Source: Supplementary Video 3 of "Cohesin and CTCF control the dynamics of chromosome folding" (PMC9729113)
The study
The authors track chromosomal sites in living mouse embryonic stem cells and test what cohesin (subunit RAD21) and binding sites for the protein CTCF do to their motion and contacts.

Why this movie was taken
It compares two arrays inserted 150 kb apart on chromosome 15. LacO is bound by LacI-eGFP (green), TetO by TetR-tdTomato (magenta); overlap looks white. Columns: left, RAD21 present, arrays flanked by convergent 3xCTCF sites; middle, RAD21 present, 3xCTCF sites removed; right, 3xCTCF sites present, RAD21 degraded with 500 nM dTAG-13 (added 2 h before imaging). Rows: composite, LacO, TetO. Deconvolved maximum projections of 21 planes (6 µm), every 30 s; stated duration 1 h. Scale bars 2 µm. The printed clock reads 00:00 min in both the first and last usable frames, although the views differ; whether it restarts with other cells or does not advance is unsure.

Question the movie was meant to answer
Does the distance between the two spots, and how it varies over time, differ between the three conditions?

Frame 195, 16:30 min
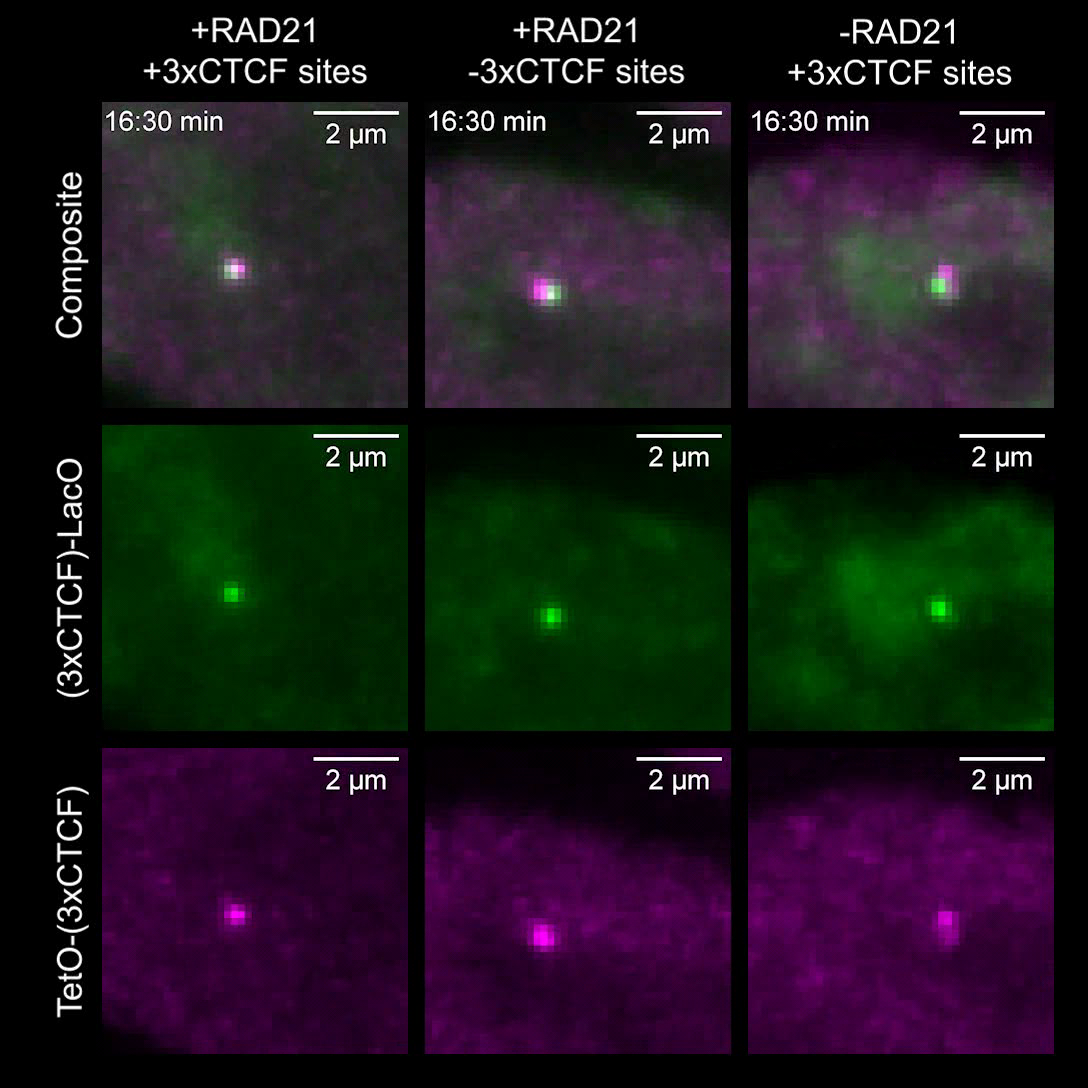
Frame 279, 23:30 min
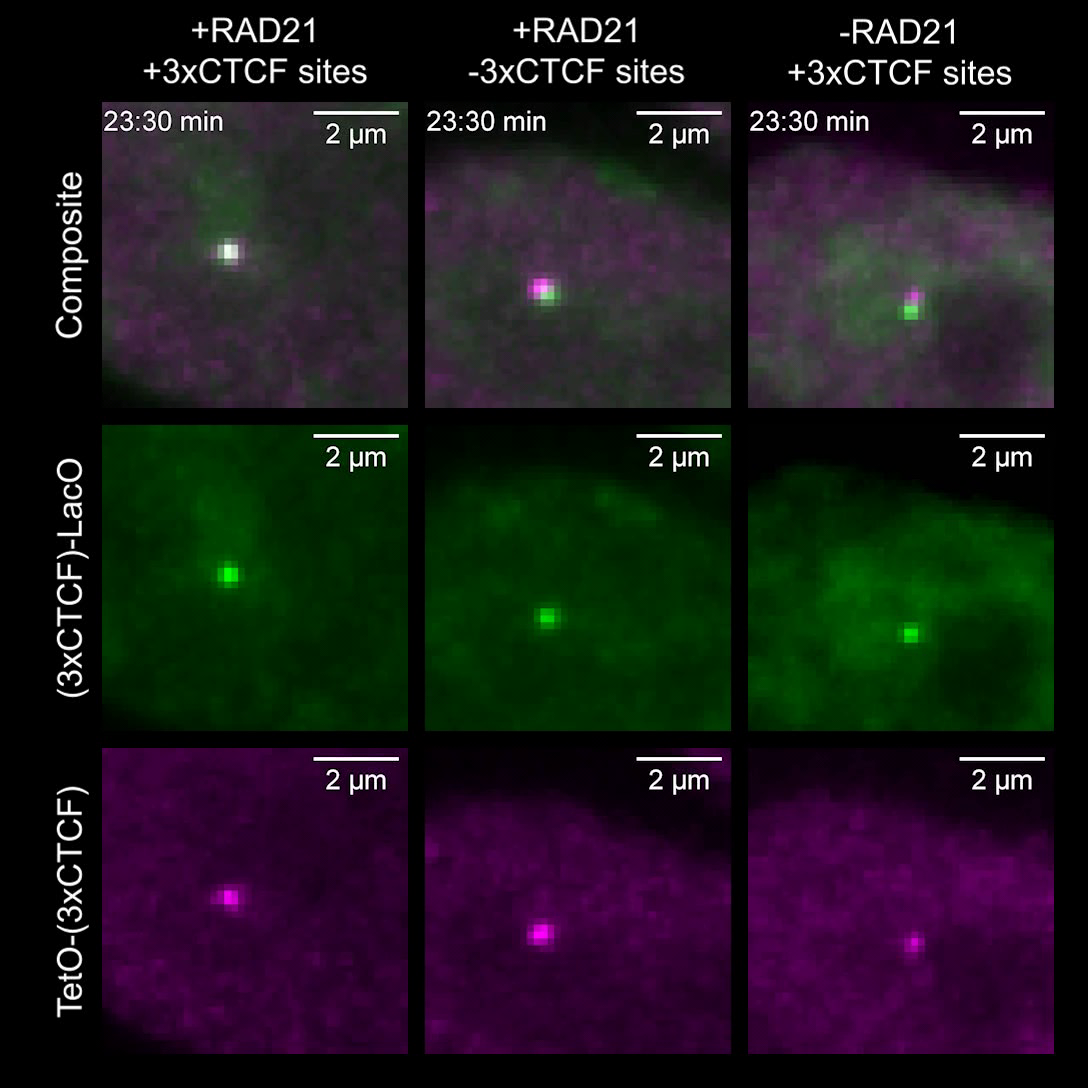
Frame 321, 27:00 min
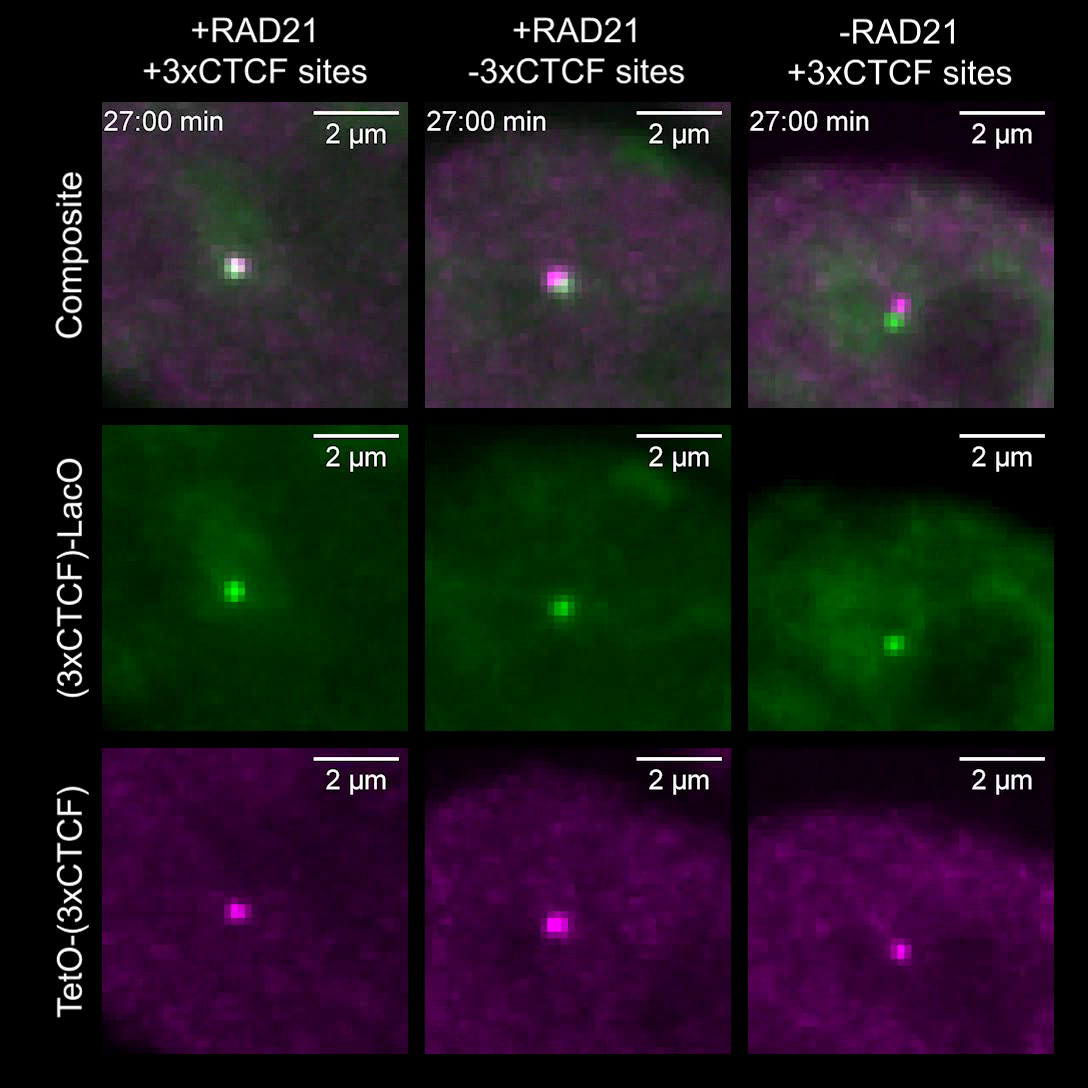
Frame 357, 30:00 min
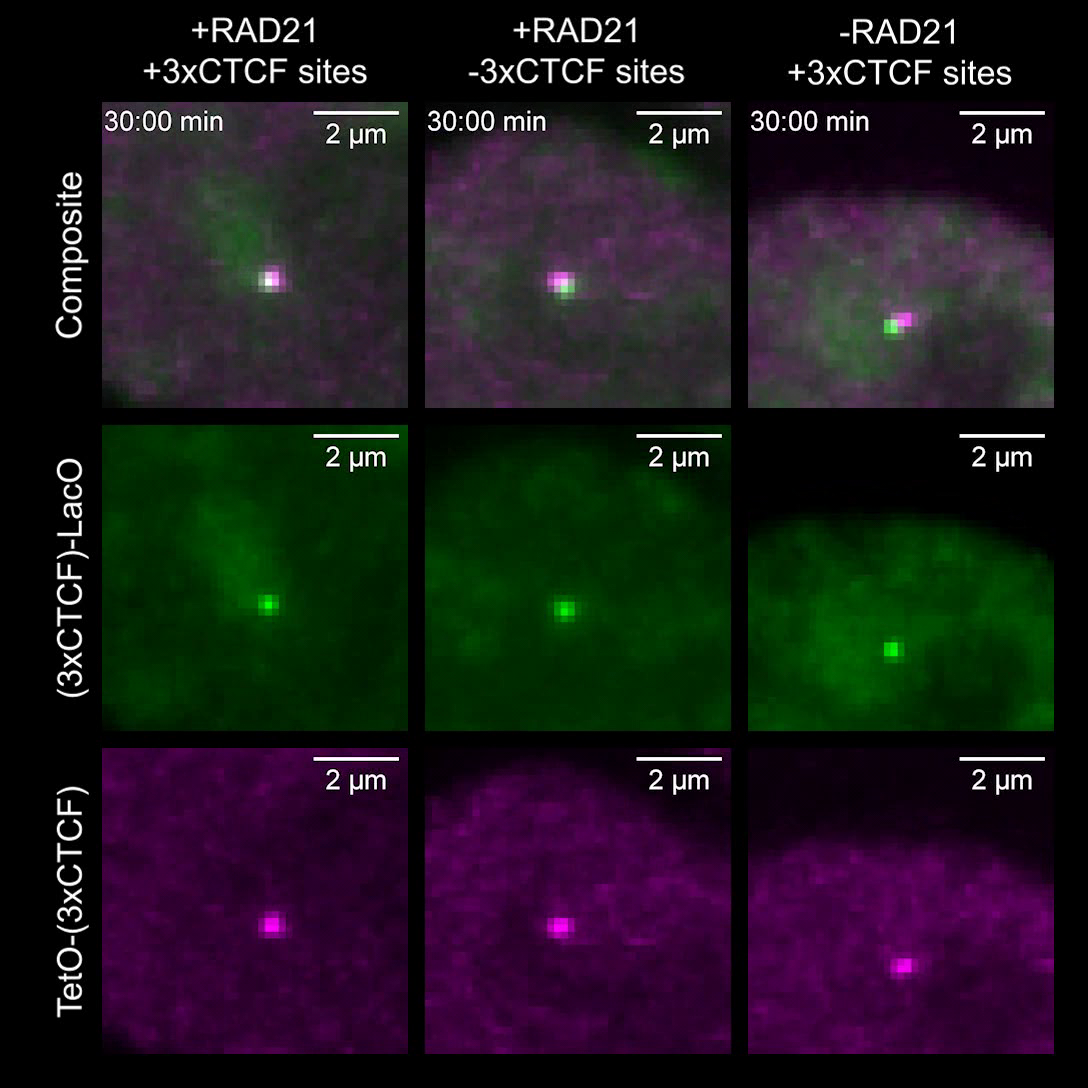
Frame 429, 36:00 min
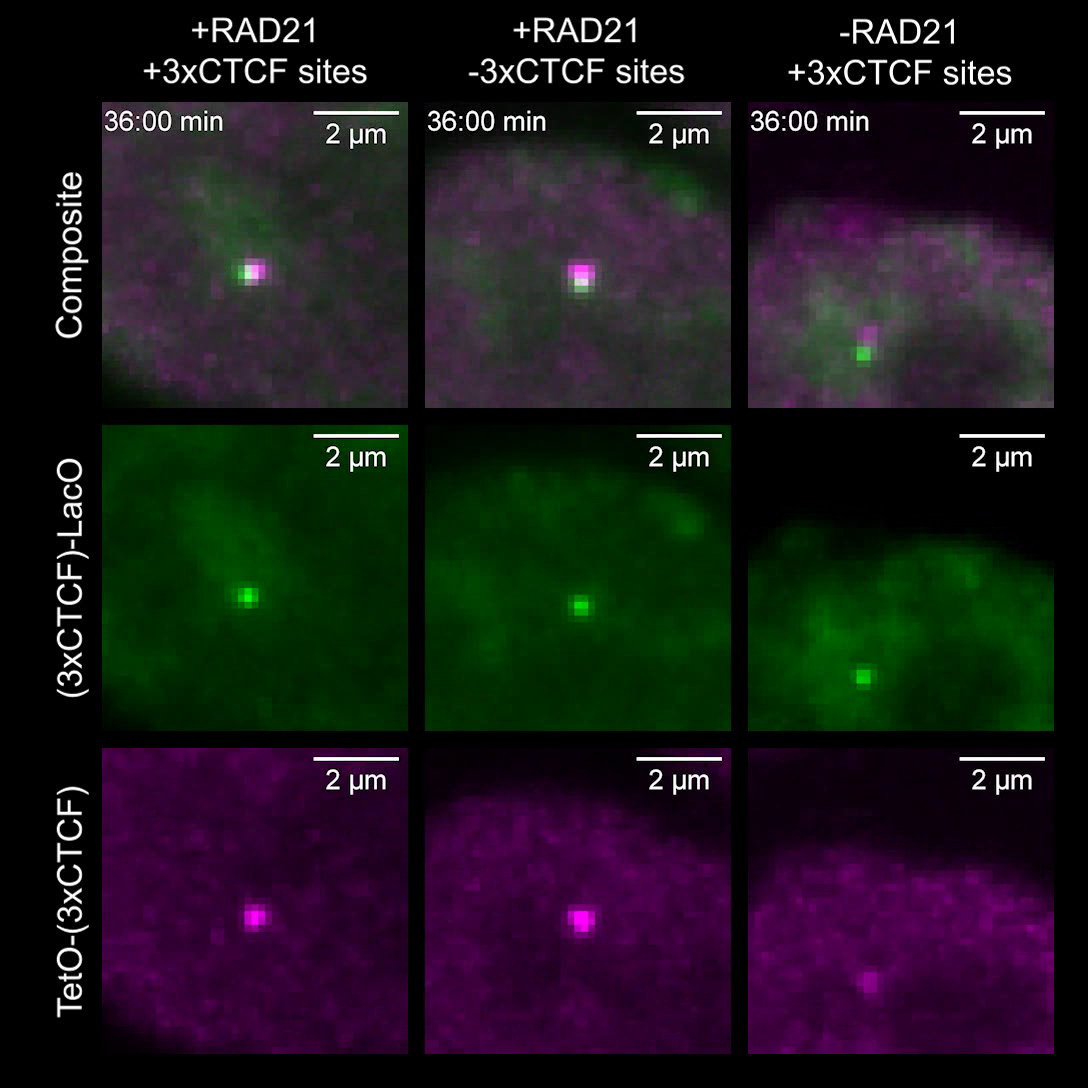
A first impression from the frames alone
Long-lived but reversible open state with fast flicker on top, suggesting two timescales in cohesin-depleted chromatin. Seen: the arrays meet and part before about 17:00. They then stay mostly 0.3-0.5 µm apart from 17:30 to 41:30, with compact TetO at 27:00, 34:00 and 40:00, close within 30 s by 42:00, flicker, and end together. Inference: a fast fluctuation rides on a slow state lasting more than 20 min. A simple 150 kb polymer without extrusion would be expected to relax more smoothly. Candidates are slow relaxation in crowded chromatin, transient attachment of one end to a nuclear structure, a change of chromatin state, or tilt of the pair relative to the projection.

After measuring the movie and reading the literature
Cohesin-depleted DNA pair stays apart 24 minutes
In the one cohesin-depleted cell filmed, two DNA sites 150 kb apart stayed further apart for about 24 minutes and then came back together, an alternation the source paper already plots for the same condition.

The deciding test, 3D separation in many cohesin-depleted cells with nuclear rotation removed, cannot be run here. There is 1 depleted cell, one open interval, and only projections.

In that cell the observation holds. I tracked both arrays at 121 timepoints. Median separation was 0.15 µm for the first 11.5 min, 0.41 µm from 17:30 to 41:30, and 0.18 µm at the end. No timepoint in the open interval fell below 0.2 µm. Error is about 0.05 µm per axis, from one control cell measured in two movies. Bright TetO spots alone gave the same result. The closing flickered (0.39, 0.18, 0.35, 0.15 µm) rather than switching cleanly. The final '00:00' is 60:00.

The interpretation is only partly supported. Fast flicker on slow wandering is what one flexible chain does, because it relaxes through many modes; the paper's simulated chain without extrusion is jagged, not smooth. Distances in this cell do not split into two groups (one Gaussian beats two), a two-timescale OU fit gains nothing, and 30 s motion is similar inside and outside the interval. The +RAD21/-CTCF cell has a weaker slow episode that one-state models reproduce.

Several measurements go the other way. One-state models rarely make so clear a block: p 0 to 0.024 with noise fixed, up to 0.025 for the block and 0.115 for the longest run in earlier fits. A step fits better by 8 to 21 AIC units. The interval and cell were picked after looking, so these are optimistic. The radial MSD here still rises at 24 min, and the paper's population curve without RAD21 (277 -CTCF cells, ED Fig. 7B) creeps up past 1,000 s where its simulation flattens. Slow motion beyond that model is therefore plausible, but discrete states are not shown.

In-plane rotation cannot change projected length. Tilt in depth remains open. Cause (attachment, crowding, chromatin change) is untested.

The source paper already plots the event: the Fig. 5a trace for the same condition is distal for about 65 min between proximal stretches, contacts recur every 22 min on average, and the distal distances match. Nearest other papers opened: yeast pairs whose conformations persist 1-10 min in single cells, human anchors open about 90% of the time without cohesin, and fly pairs with long power-law memory.

Verdict: real in 1 of 1 cells, ordinary for this condition, already plotted; a separate slow state is unproven.

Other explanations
1. A genuine slow second state (attachment to a nuclear structure, local chromatin change, slow crowded relaxation), about 17%. For: step-model AIC, rising MSD here and in ED Fig. 7B, steady TetO side in the nucleolus frame (perpendicular -0.38±0.13 µm against -0.08 and -0.15). Against: 1 cell; unimodal distances; two-component OU no better than one (AIC -264.1, -264.2); 30 s squared steps 0.041, 0.056, 0.044 µm² before, during, after, so no damping as a tether might give.
2. Tilt of a separated pair in the projection, about 12%. For: the nucleus moves and turns in plane. Against: onset and closing take about 1 min or less, while the nucleolus angle changes gradually. Not testable without z.
3. Residual colour offset or TetO fit bias, about 2%. For: columns have unequal constant offsets. Against: a constant offset cannot make a temporary block; precision 0.05 µm; bright-TetO result unchanged.
4. Residual cohesin holding the closed periods, about 2%: RAD21 is not imaged here; the paper's blot shows loss after 2 h dTAG.

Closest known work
PMC9729113 (source; opened by passages and figures): same condition and same alternation; differs in using 3D distances over hundreds of cells and in not discussing two timescales after depletion.
PMC5016949 (opened by passages): yeast syntenic pairs; conformation differences persist 1-10 min in individual cells and the authors suggest mechanisms may maintain them. Same idea of persistent separation; differs in organism, no cohesin depletion.
PMC12695666 (opened by passages): human TAD anchors; 89-94% open after RAD21 depletion, about 9-11% proximal in three regions. Differs in loci and cell type.
PMC9882297 (opened by passages): fly pairs including 149 kb; two-locus autocorrelation has a long power-law tail as in an ideal chain. Differs in organism and no depletion.
Left as new: only a possible metastable extended state lasting tens of minutes without cohesin, not established here.

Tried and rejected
Free-noise fits drove Rouse noise to zero, so noise was fixed at 0.05 µm from the Video 2 repeat. Two-timescale OU: no AIC gain. Two-Gaussian mixture of distances: worse than one. First-pass tracking was half a minute out of step with the clock; replaced in a check. Synthetic switch: the best-segment statistic reached 0.40 in 100 of 100 runs, so the test can see a switch. Brightness, precision and in-plane rotation rejected as causes. The nucleolus position is a rough intensity centroid, noisy in distance. Searches for a dedicated report of slow states in cohesin-depleted pairs found none, with limited coverage.

